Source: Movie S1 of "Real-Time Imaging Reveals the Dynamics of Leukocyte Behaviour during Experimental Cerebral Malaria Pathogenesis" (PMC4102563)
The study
The authors use two-photon intravital microscopy through an open-skull cranial window in living, anaesthetised mice to follow leukocytes in superficial (pial) brain vessels, with or without Plasmodium berghei ANKA infection.

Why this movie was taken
It is the uninfected baseline. The mouse is a MacGreen (c-fms-GFP) reporter: GFP (green) marks mainly monocytes and granulocytes in the circulation, and also perivascular myeloid cells outside the vessels. Red is TRITC-dextran injected into the blood to mark the vessel; blue, where present, is second harmonic signal from extracellular matrix fibres. Single panel, one x–y plane. Printed scale bar 100 µm (the methods give a 300 µm field, which does not match the bar). The printed clock runs from 0 to 12.4 s, but the paper states 1 frame per second, so true timing is uncertain.

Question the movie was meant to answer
How do GFP+ leukocytes behave in a brain vessel of an uninfected mouse, and do they interact with the vessel wall?

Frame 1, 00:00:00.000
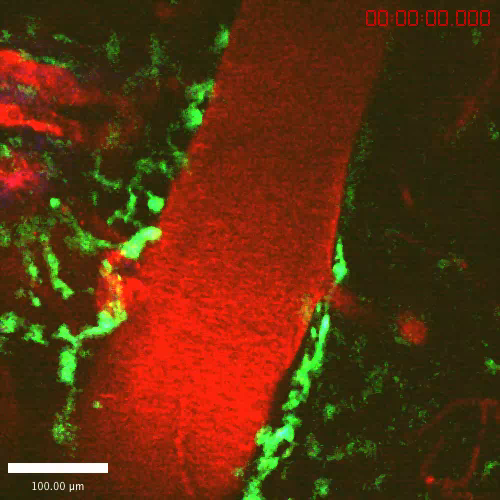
This is a large pial vessel, probably a vein, on the brain surface of a living, uninfected mouse. TRITC-dextran fills its plasma. Endothelium bounds the lumen, and beyond it lies a perivascular space where resident myeloid cells sit. In MacGreen mice the c-fms promoter labels these residents as well as circulating monocytes and granulocytes, so position relative to the wall matters. In other healthy brain vessels, resting endothelium displays few adhesion molecules and most leukocytes pass without engaging it. The movie tests whether that holds here, as the baseline for malaria.

At this moment the dextran column has a sharp edge along much of the main vessel, with no obvious leakage there. The fine dark mottling within it probably comes from red cells, which exclude the dye and are smeared by flow during scanning. Elongated and branched GFP+ cells line both flanks; along the lower right wall a dark gap separates them from the plasma, which fits perivascular macrophages rather than adherent leukocytes. No distinct, bright GFP+ cell occupies the central lumen. One faint GFP patch overlaps the dextran just inside the right wall, near an apparent side branch: it could be a leukocyte at the endothelium or a perivascular cell partly above or below the plane. Only its behaviour over time can separate these.

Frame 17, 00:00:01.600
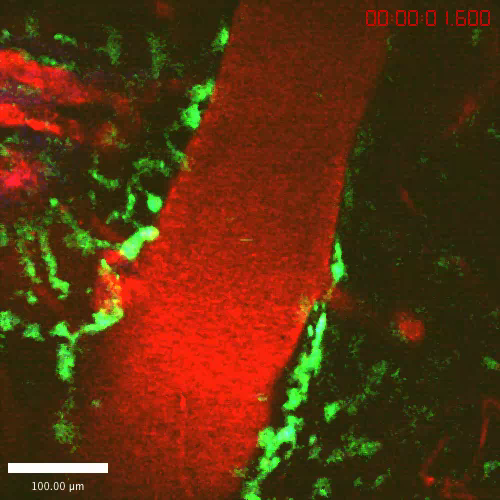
Circulating GFP+ leukocytes are now passing through the lumen, apparently carried by flow, and the endothelium holds none of them in view. Most appear over this interval as small GFP+ dashes, singly or a few at a time, within the dextran-filled plasma. Two are present now: one in mid-lumen and one close to the lower right wall. Each is a thin sliver a leukocyte-length long but much flatter than a round cell, as expected if a monocyte or granulocyte moves quickly while the laser scans past it. Leukocytes in a healthy pial artery likewise appeared as streaks too fast to track (PMC3539661).

Two cells did come right up to the vessel edge. At 0.4 a GFP+ streak lay against the resident cell at the left wall, and at 1.2 a bright, compact cell sat on the upper end of the faint patch by the side branch. Each was gone one time point later, so any contact was brief unless the cell left the plane. Individual cells cannot be matched over time, so speed and flow direction remain unresolved.

The GFP+ cells along the flanks keep their positions and shapes, supporting their identification as perivascular residents. The faint patch also stays put, which excludes free flow and makes rolling unlikely, but cannot distinguish an arrested leukocyte from a perivascular cell.

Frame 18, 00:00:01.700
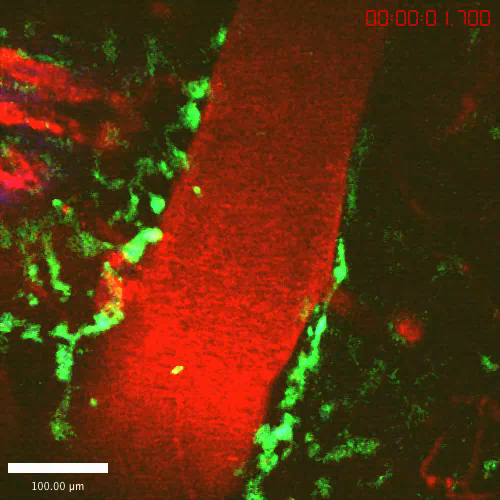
Circulating myeloid cells keep passing through the lumen, and some may now be moving more slowly than others. Both earlier GFP+ slivers have gone, so neither cell was held by endothelium in this plane. Two brighter, more compact GFP+ cells have appeared where none was before: one in the lower mid-lumen, slanted roughly along the vessel axis, and one rounder cell toward the left wall. A leukocyte keeps a fuller outline if it moves slowly relative to the scan, so the rounder cell may be in slower fluid near the wall or briefly contacting endothelium. However, dextran separates it from the visible wall by at least a cell's width, and cell depth and direction relative to the scan also affect shape. One frame cannot establish rolling; whether it reappears nearby is the test.

The perivascular GFP+ cells and the faint patch by the side branch remain, apart from small shared tissue shifts. No new arrest is evident.

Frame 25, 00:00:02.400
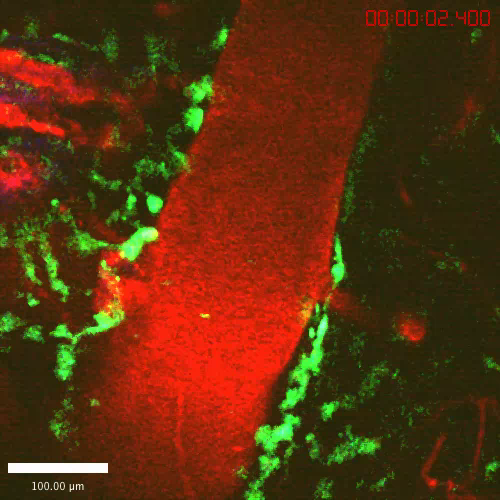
Circulating monocytes and granulocytes continue to pass without being captured by the endothelium. The slanted mid-lumen cell and the rounder cell near the left wall were both gone at the next time point. Only a tiny GFP+ speck, too small to call a cell, lay within a cell's width of where the rounder cell had been, and it too was then gone. The speck could be that cell slipping out of the plane, but no comparable cell reappeared, which weakens my suggestion that it was slow or touching the wall. Even in inflamed brain vessels, leukocytes roll at up to about 20–50 µm per second (PMC3539661), so a roller should stay in view for successive frames at either possible timing, unless it left the plane.

Later GFP+ cells appeared singly or in small groups, sometimes with none visible, as expected for intermittent arrivals in blood. At 2.3 one cell lay right beside the faint patch by the side branch and another lay at the left plasma margin itself, against the resident cell there. Neither remains, while a new flattened sliver occupies mid-lumen. Even a cell at the wall was therefore not retained in view, consistent with non-adhesive endothelium.

The faint patch outlasted its passing neighbour, so it is a separate, stationary structure, still either perivascular or arrested. The other flanking cells are unchanged.

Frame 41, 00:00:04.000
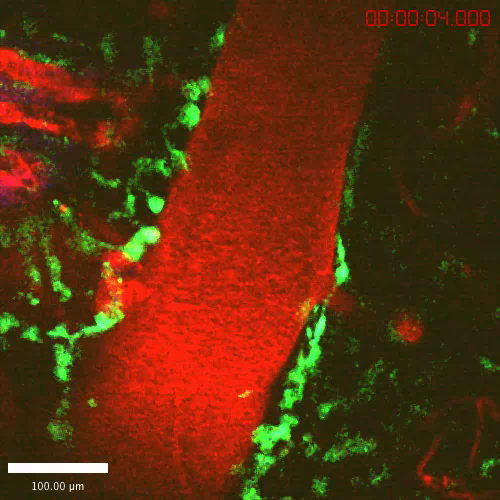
The endothelium still retains no circulating GFP+ myeloid cell in view, even though the side-branch patch had close company in this interval. At 3.1 a compact cell lay just above the patch. At 3.8 the patch itself held a bright, compact, roughly leukocyte-sized GFP+ body, which was gone at the next time point while the dim patch remained. Resident GFP+ cells nearby did not brighten with it, so a leukocyte crossing or briefly touching the patch explains this better than a shift in depth. Any contact was too short to count as arrest, unless the cell left the plane.

The lower right wall offers a second test. A cell lay in the plasma near it at 3.2 while another crossed mid-lumen. Both then disappeared, and the near-wall spot was empty before the slanted cell now visible in nearly the same region. That gap makes a single arrested cell unlikely; two separate cells probably took similar paths. Dextran still separates the present cell from the visible wall, so nearness does not show contact.

The flanking perivascular cells persist, apart from shared tissue shifts. A small GFP+ spot at the blurred lower left vessel margin also stays put; it is probably perivascular, but the indistinct edge leaves that open.

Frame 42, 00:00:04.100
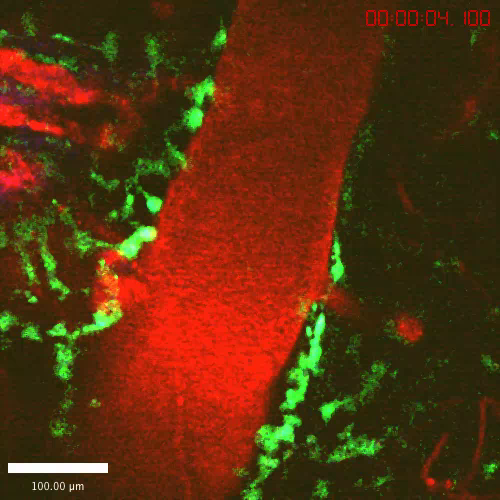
The endothelium did not hold the near-wall leukocyte: the slanted GFP+ cell in the lower lumen is gone one time point later, and no distinct GFP+ cell is visible anywhere in the dextran-filled plasma. This supports separate cells passing close to the wall rather than one arrested cell. If it stayed in plane, it had to travel roughly 70 to 120 µm to leave through the nearer end, depending on which scale is right. That is fast for rolling even over a full second, but moving out of the thin optical section would need far less travel. The empty lumen fits intermittent delivery of myeloid cells by blood.

The faint patch by the side branch remains, again outlasting a passing cell. Flanking perivascular cells shift slightly and some processes gain or lose brightness, probably because pulsation or breathing moves tissue through the plane; this is not evidence of migration. The wall gains no new adherent cell.

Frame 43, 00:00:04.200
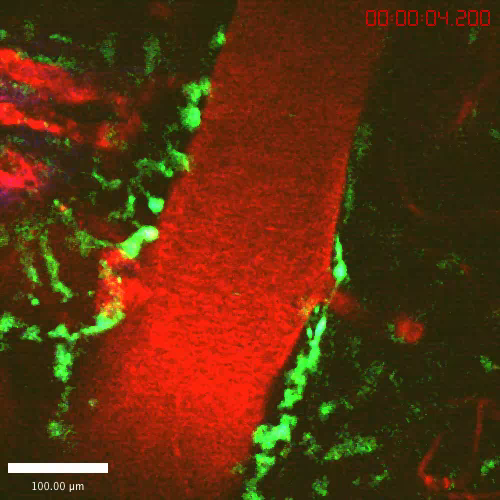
Only a faint trace of circulating myeloid cells crosses the plane now, and none is held by endothelium. One very thin GFP+ sliver lies in mid-lumen, roughly level with the side branch, where the plasma was clear one time point earlier. It is flat and dim, so it is probably a fast leukocyte caught on a few scan lines or grazing the optical section; alone, it could also be noise. No GFP+ cell has reappeared along the lower right wall, which further weakens any case for arrest there.

The faint patch by the side branch persists. A thin, weak GFP signal seems to run from it across the branch mouth toward the flanking cell above. If that is a real process, the patch is more likely part of a perivascular cell hugging the junction than an arrested leukocyte, although overlap in depth could mimic a link. Flanking cells and vessel wall shift together, which indicates tissue motion rather than migration or dilation.

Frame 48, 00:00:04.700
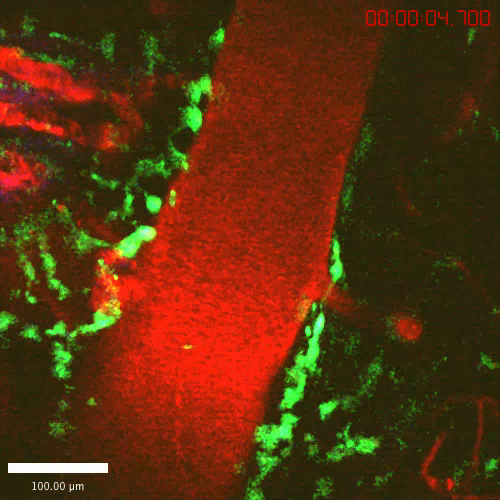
Circulating myeloid cells are still being delivered singly or a few at a time, and one now lies at the endothelium's edge, as close as any passer so far. Early in the interval a rounded GFP+ cell appeared in the plasma about two to three cell widths inside the left wall, with fainter slivers upstream or downstream of it; the rounded cell was gone one time point later. Single cells then crossed different parts of the lumen, ending with the thin sliver now in lower mid-lumen.

The new near-wall cell lies at the left plasma margin, elongated along the vessel, unlike the slivers flattened across it. Slower movement near the wall or brief tethering could preserve that length, but motion relative to the scan could also produce it. It is not the earlier rounded cell held in place, because that stretch of wall was empty in between. Whether it persists will test for contact.

The patch by the side branch persists, and a thin GFP signal across the branch mouth recurs with varying strength. That keeps a perivascular cell the likelier reading, although overlap in depth remains possible. No firm arrest is established.

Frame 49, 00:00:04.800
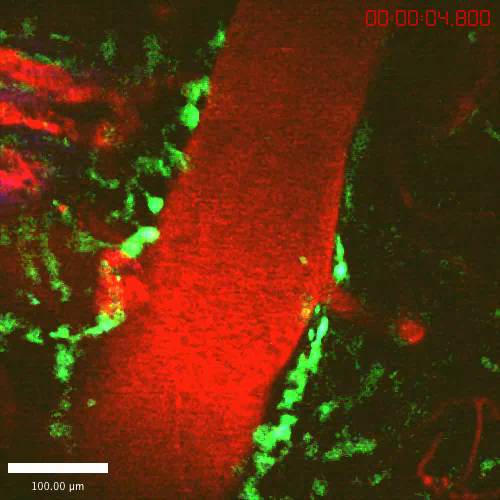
The endothelium did not visibly retain the leukocyte at the left plasma margin: it is gone one time point later, as is the mid-lumen sliver. If the margin cell touched the wall, the contact was brief, although it may also have left the plane. A different circulating GFP+ cell, small and compact, now lies just above the side branch, inside the right wall. Neither earlier cell is a likely source, since reaching this spot would mean crossing the stream. More than a cell's width of dextran separates it from the visible wall, so it shows no adhesion.

The patch by the side branch stays, but its lower part is brighter and more compact, while the link across the branch mouth is fainter. The plane probably cuts it at a new depth; a passing leukocyte overlapping it is possible. The fainter link leaves its perivascular identity probable, not proven. Walls and flanking cells move together mid-vessel, indicating tissue motion rather than dilation.

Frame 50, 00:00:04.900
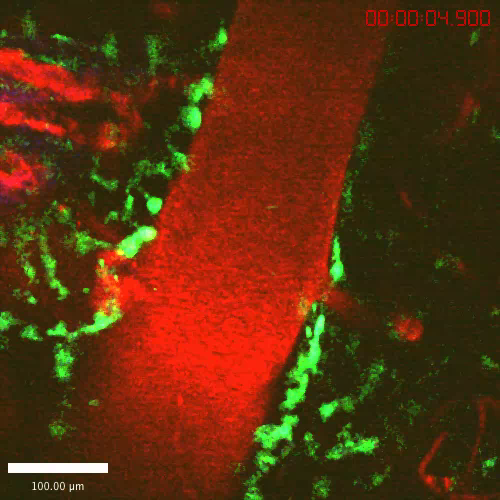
The endothelium again held no passing leukocyte. The compact GFP+ cell above the side branch is gone, and nothing comparable remains along the nearby wall. Its fuller outline therefore did not signal arrest, though a brief touch or exit from the plane cannot be excluded. One very thin GFP+ sliver now lies in the upper mid-lumen, probably a fast myeloid cell caught on a few scan lines. It is unlikely to be the same cell, because getting there would mean cutting across the vessel axis. A tiny speck nearer the left wall is too small to call a cell.

The patch by the side branch has returned to its dim, diffuse form, while weak GFP signal is visible again in the branch mouth. That reversal fits a fixed structure cut at varying depth, or a leukocyte that briefly overlapped it; it does not indicate lasting recruitment. Flanking perivascular cells and walls shift slightly together, consistent with tissue motion.

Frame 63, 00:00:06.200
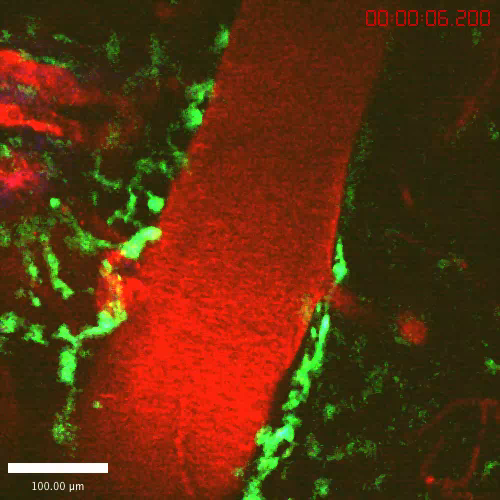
Circulating myeloid cells arrived in a small cluster late in this interval, and the endothelium kept none that could be followed. Thin GFP+ slivers crossed first. At 5.4 a long, bright cell lay about a cell's width inside the lower right plasma margin, and it was gone one time point later. At 6.0 several cells were present at once, one inside the right wall above the side branch and others toward the left wall; at 6.1 only a single thin sliver remained, elsewhere in the lumen. No wall capture followed, though very brief contacts could be missed.

The present view is not the next moment in this animal. It repeats clock 0, down to the fine mottling of the blood, so the record has ended and restarted. The abrupt change in tissue depth is therefore slow drift undone in one step: over the record the side-branch patch and the GFP+ cells beyond the lower right wall gradually brightened, while the signal across the branch mouth and the lower-left spot weakened. The rounded cell outside the left wall was present throughout, so it is a resident and not an emigrant.

The patch never moved along the wall, which favours a fixed structure cut at changing depth. The record holds 62 unique time points, about a minute at the paper's stated rate.

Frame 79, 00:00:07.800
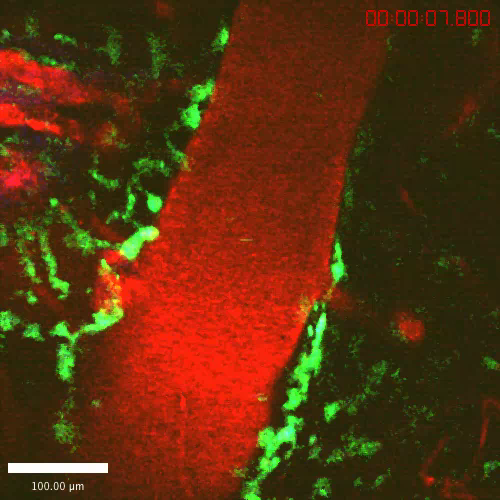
This passage shows the same blood and the same cells as clocks 0.1 to 1.6 again, so the burst of about five or six GFP+ slivers spread through the lumen is one burst, not a second delivery. Within it, uneven spacing of leukocytes in the blood probably explains why several crossed together and the plasma then almost cleared.

The closest approach is also a repeat: at 7.4 a bright, compact cell sits on the upper end of the side-branch patch, and it is gone one time point later. That still argues against lasting capture, but only once. The thin mid-lumen sliver and the short cell at the lower right plasma margin now in view are likewise the pair seen at 1.6. The side-branch patch, the rounded resident outside the left wall and the other flanking cells hold their places, adding no independent support to what the first pass showed.

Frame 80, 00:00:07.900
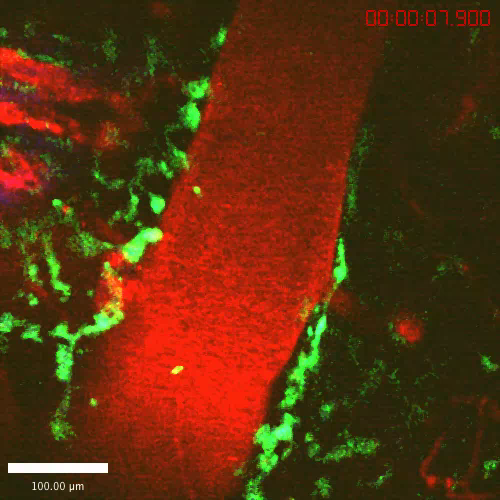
The two fuller circulating GFP+ cells now in the plasma, one rounded inside the left wall and one slanted in the lower lumen, are the same pair seen at 1.7, and the near-wall cell that has just vanished is the same loss. The endothelium's failure to hold it therefore counts once.

The pair remains informative about flow. Both cells are far apart and away from visible endothelium, yet both keep full outlines at the same moment. Good centring in the optical section or a brief slowing of the whole stream could explain this without tethering. The rounded cell is separated from the visible wall by more than its own width of dextran. The side-branch patch and the lower-left spot remain in place, so no new arrest is evident.

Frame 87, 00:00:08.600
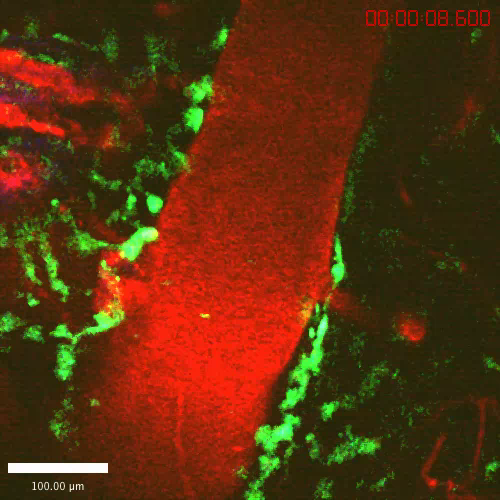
The endothelium again appears to keep no circulating myeloid cell, but this is the same sequence as clocks 1.8 to 2.4 and adds no independent test. The rounder cell inside the left wall leaves only a tiny GFP+ speck nearby before its place is empty. A cell at the left plasma margin and another beside the side-branch patch, both seen at 8.5, are absent now. Any contact was therefore brief unless those cells left the plane.

The short, flat cell now in mid-lumen is the sliver seen at 2.4. It is probably a separate arrival, since coming from the patch would mean cutting across the stream. The patch outlasts its neighbour, as before; that supports a fixed structure but does not decide between a perivascular cell and an arrested leukocyte.

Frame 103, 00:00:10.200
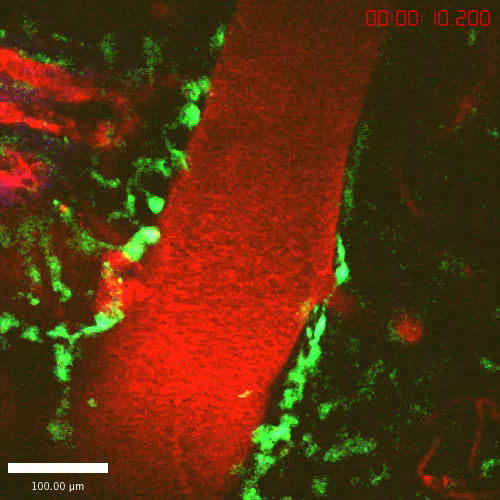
The slanted GFP+ cell now in the plasma near the lower right wall is the one seen at 4.0, and the earlier cell near the same wall is the one seen at 3.2. The two passages within the record, separated by empty plasma, suggest separate cells on similar paths, but two sightings are too few to show a favoured route or pushing of leukocytes outward by red cells. Roughly a cell's length of dextran still separates this one from the visible wall, so it shows no contact.

The side-branch patch also repeats its brief encounter: at 10.0 a bright, compact, leukocyte-sized body lies on it and is gone one time point later. That fits a circulating cell crossing or touching the patch without being kept. The flanking perivascular cells and the lower-left spot hold their places, and lasting recruitment to the wall is not evident.

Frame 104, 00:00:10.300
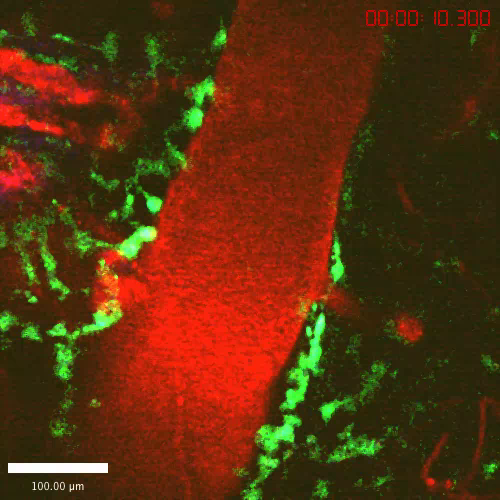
The near-wall leukocyte is gone and the plasma holds no distinct GFP+ cell, exactly as at 4.1, so this is the same non-retention seen again and not another passing cell.

The tissue motion is worth reading here. Both vessel walls and their flanking cells shift one way near the top and the opposite way at the side branch, by only a few micrometres, while the lumen keeps nearly the same width there. That pattern fits movement of the tissue while the scan crosses it, not constriction. Breathing is a likely cause, since respiration-induced bobbing is a known effect in this preparation (PMC3539661); the heartbeat is another. Parenchymal GFP+ cells beyond the lower right wall look brighter and more continuous, probably because the plane cuts them at a new depth, not because they extended processes.

The side-branch patch moves with the wall and persists, as expected for a fixed structure; this cannot exclude an arrested leukocyte.

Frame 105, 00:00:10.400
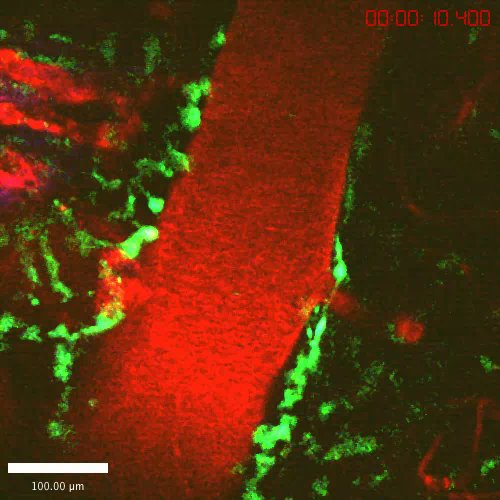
Only faint traces of circulating myeloid cells cross the plane, as at 4.2, whose view this repeats. A very thin GFP+ sliver lies in mid-lumen near side-branch level, far from both walls and only a few scan lines deep; it is probably a fast leukocyte or one grazing the optical section, although noise remains possible. The empty near-wall region in the lower lumen is the same absence already seen and does not further weaken the case for arrest.

Parenchymal GFP+ cells beyond the lower right wall have dimmed and broken up within one time point. So quick a reversal supports a depth shift over process extension or retraction. The thin GFP signal across the branch mouth looks continuous with the side-branch patch here. That favours a perivascular cell spanning the junction, though overlap in depth could mimic the link.

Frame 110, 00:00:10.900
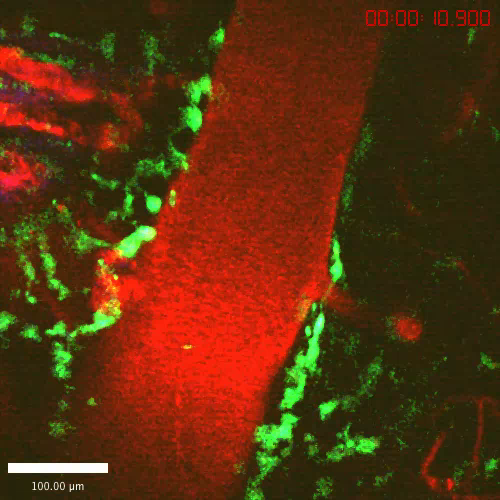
The GFP+ cell now at the left plasma margin, beside the rounded perivascular resident, is the one seen at 4.7. Its stretch of wall was empty just before, so it is not the rounded cell that crossed the plasma two to three cell widths inside the wall earlier in this interval. It is elongated along the vessel while most passers are flattened across it, which could mean a leukocyte slowed or briefly tethered at the endothelium, or one moving with the scan. A perivascular cell brought into the plane is less likely, because its resident neighbours do not change to match. One time point cannot show adhesion.

The thin sliver in the lower lumen and the fainter cells before it are repeats as well. The side-branch patch and the signal across the branch mouth persist.

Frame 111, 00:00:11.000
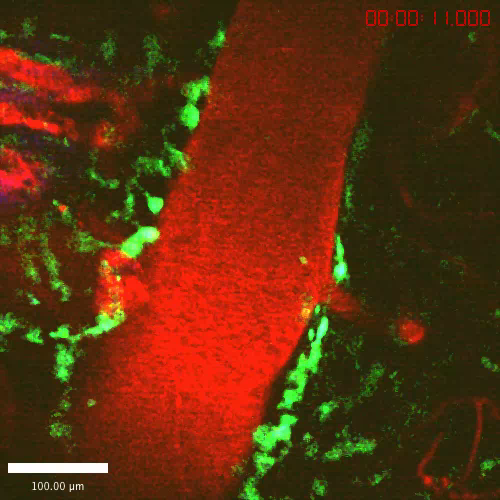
The cell at the left plasma margin is gone while the rounded perivascular resident beside it stays, so any contact was brief unless the cell left the plane. A small, compact circulating GFP+ cell now lies inside the right wall above the side branch, separated from visible endothelium by dextran. Both are the events of 4.8, so this is one test of retention seen twice.

The side-branch patch is brighter and more compact in its lower part, while the signal across the branch mouth is weaker. Opposite changes in neighbouring GFP+ structures fit a plane that cuts them at different depths; a passing leukocyte overlapping the patch is also possible. If the two structures do lie at different depths, their apparent link is weaker evidence for one continuous cell, although the patch itself still stays in place.

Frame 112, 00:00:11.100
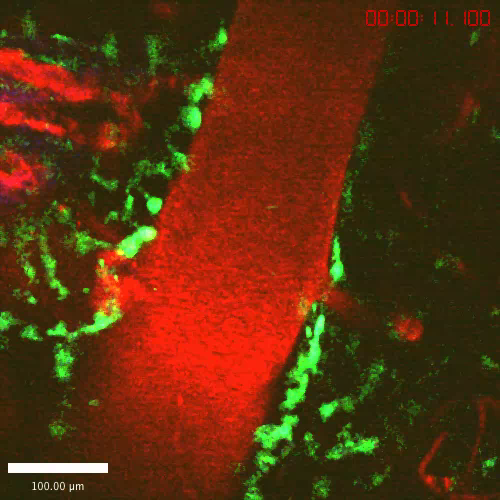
The compact leukocyte above the side branch is gone and nothing similar remains along the nearby right wall, as at 4.9, so the endothelium did not visibly retain it, although it could have left the plane. The plasma holds only a very thin GFP+ sliver in upper mid-lumen, probably a fast myeloid cell, and a speck nearer the left wall too small to call a cell.

The side-branch patch is dim and diffuse again, with weak GFP signal in the branch mouth, while walls and perivascular cells shift without lasting change. This reversal is the same one seen at 4.9 and gives no independent support for the patch's identity.

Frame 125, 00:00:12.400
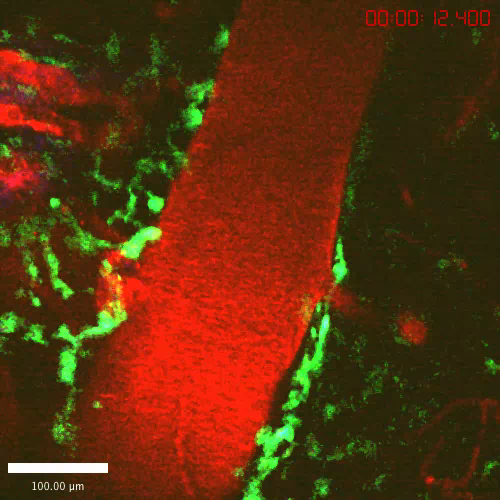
The last cluster of circulating myeloid cells left no cell held at the wall before the record restarted. As in the first pass, a long bright cell near the lower right wall at 11.6 was gone one time point later. Several cells present together at 12.2, one inside the right wall above the side branch and others toward the left wall, were gone at 12.3, when only a thin sliver remained. That final time point still belongs to the recording, so the cells' loss is real, although one time point cannot exclude brief contacts or exit from the plane.

The present cell-free lumen is clock 0 again. The abrupt depth change is drift accumulated over the record and undone at the restart. The side-branch patch brightened gradually, without moving, while the signal across the branch mouth weakened. A gradual rise fits drift better than an added leukocyte, which should have brightened it in one step.

Across the 62 unique time points, resident cells kept their places and no lasting adhesion was established. This supports a mostly non-adhesive uninfected endothelium in this plane, with brief contacts unresolved.

